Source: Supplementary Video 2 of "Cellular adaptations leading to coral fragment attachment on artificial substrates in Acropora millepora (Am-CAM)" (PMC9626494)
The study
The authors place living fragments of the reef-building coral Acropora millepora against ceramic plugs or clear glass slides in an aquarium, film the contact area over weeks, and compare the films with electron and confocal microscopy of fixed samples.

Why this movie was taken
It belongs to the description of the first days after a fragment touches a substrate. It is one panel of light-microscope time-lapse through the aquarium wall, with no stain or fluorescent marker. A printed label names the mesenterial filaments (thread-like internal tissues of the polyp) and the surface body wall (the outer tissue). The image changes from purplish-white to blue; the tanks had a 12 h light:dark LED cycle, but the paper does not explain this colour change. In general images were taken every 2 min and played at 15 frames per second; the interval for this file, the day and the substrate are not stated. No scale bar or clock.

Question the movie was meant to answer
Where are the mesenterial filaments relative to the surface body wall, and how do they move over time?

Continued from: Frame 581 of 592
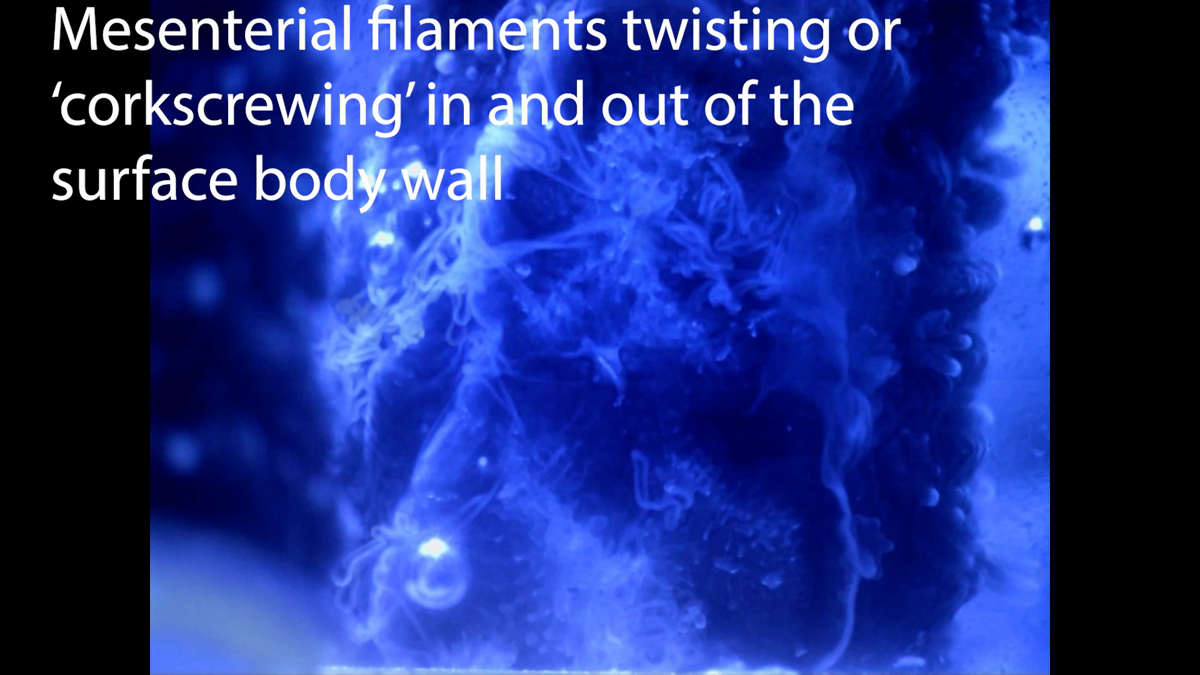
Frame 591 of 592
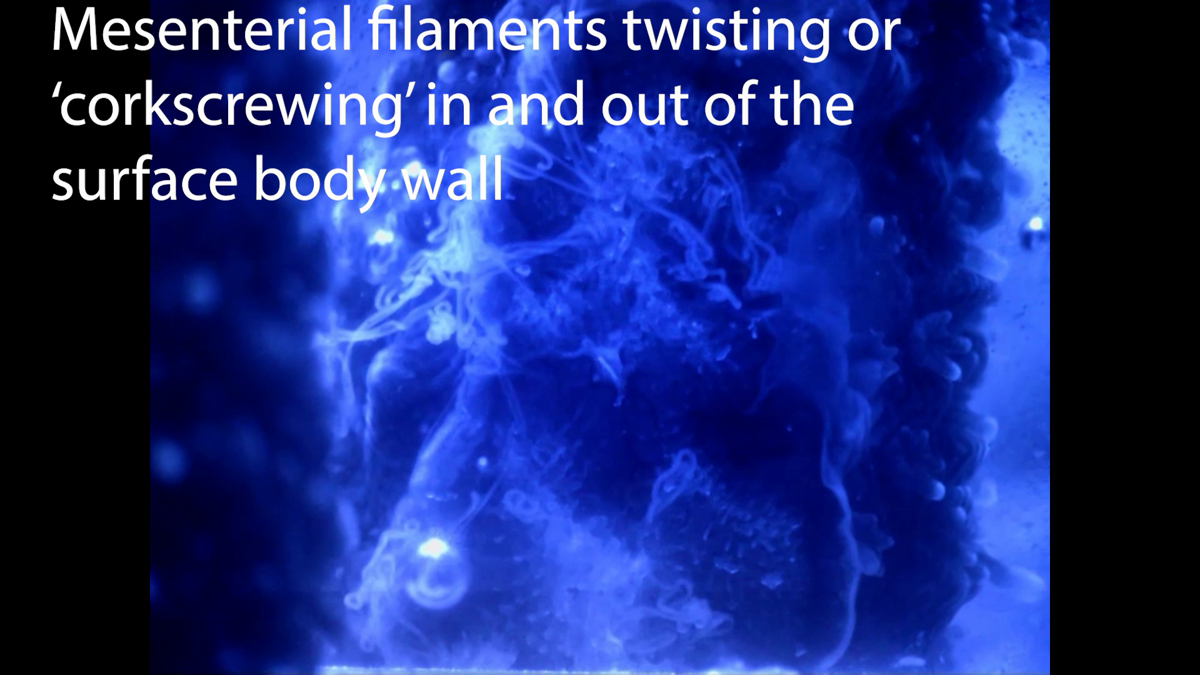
The shaded-flank bundle tightens without losing its reach. Its piled loops gather midway along the bundle by frame 584, string out by frame 588 and draw into a compact knob nearer the ridge by frame 591. Beyond them, other strands become nearly straight and converge on one point at the margin, where they bend downward. Mesentery muscle is probably taking up slack; the outer end may be held on a surface there, or the strands may only bend around the margin. Adhesion is unresolved.

Closer to the ridge, a closed-ended hairpin lengthens by frame 583, spreads into hooked folds by frames 584–587, then draws back beside the ridge by frames 589–590. Near the base, the outward folds straighten by frames 583–586, then recoil into a short, ring-ended loop. The lower-middle hairpin and coil merge into one narrow loop that stays out, while a small loop and a tangle become clearer lower on the wall. Near the film's end, filaments remain exposed and locally active; passage through the body wall is still not directly seen.

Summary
Mesenterial filaments are the free edges of the partitions dividing each polyp's gut. In corals generally, they carry digestive gland cells, stinging cells and cilia. Here they lay outside the Acropora fragment from the first frames and were still active at frame 591, about 13 hours later if images were 2 min apart, because three movie frames blend about two exposures. Filaments went out as closed-ended folds, coiled, shortened and reached out again, often within minutes. Mesentery muscle probably released and hauled in slack, with cilia moving the loops, but neither is visible.

A rope outside the shaded-flank ridge twisted and shortened at frames 3–10. Activity then shifted among sites: shaded-flank exposure fell by frame 147, rebounded by frame 221, and was strong there by frame 295. Lower-middle sorties at frames 369–399 and 465–502 ended, but one appearing by frame 541 probably lasted to the end. The shaded-flank bundle reached far out from frame 465, with repeated recoil, and a second group went out near the base by frame 541. No synchronous withdrawal was seen.

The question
The movie answers this partly. It clearly shows filaments outside, lying over the body wall and extending past its margin (frames 3, 73, 527 and 591). It also shows how they move: they extend as loops, fold, corkscrew and shorten (frames 3–17, 56–73, 126–147 and 369–399), with neighbouring groups often doing opposite things. Which tissue touches the substrate is not labelled; the flat tract between the two ridges is the likeliest.

Movement "in and out of" the wall, as the printed label puts it, is plausible but not directly shown. The filament that corkscrewed back to one mid-wall spot at frames 126–147 is the best candidate for withdrawal, and the recurrent upper ridge spot at frames 246–591 is another candidate passage. Other apparent exits were not: the cord at the lower junction proved to be a fold hooked over the ridge when it let go at frames 241–248, and the small loop at frames 193–221 had a stalk lying over the wall. No opening is resolved, so filaments could also emerge from mouths.

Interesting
First, shaded-flank filaments repeatedly converge on one upper ridge spot (frames 246–591). It could be a reusable opening, or merely a place where filaments cross the ridge, as the lower cord did. Recurrence is clear; an opening is uncertain. Close-up imaging followed by sectioning that spot could decide.

Second, twisting does not predict withdrawal. Helices preceded disappearance at frames 5–10 and 126–147, but the cord at frames 17–41 untwisted and stayed, and the twisted cord at frame 369 still reached outward. Twist may be a general way of storing or taking up length. I am fairly sure of the dissociation, but not of the mechanism. High-speed imaging of muscle and cilia, with each separately inhibited, would test it.

Third, filament ends may be held for a time. The cord's looped end stayed at the ridge until it came free at about frame 242, and strands became nearly straight toward one point on the margin at frame 591. This could be temporary adhesion or digestion of a surface, but confidence is low, because a loop may also just catch on tissue or bend around an edge. Side-view imaging, gentle displacement of the end, and staining the surface for secretions or discharged stinging capsules could test this.

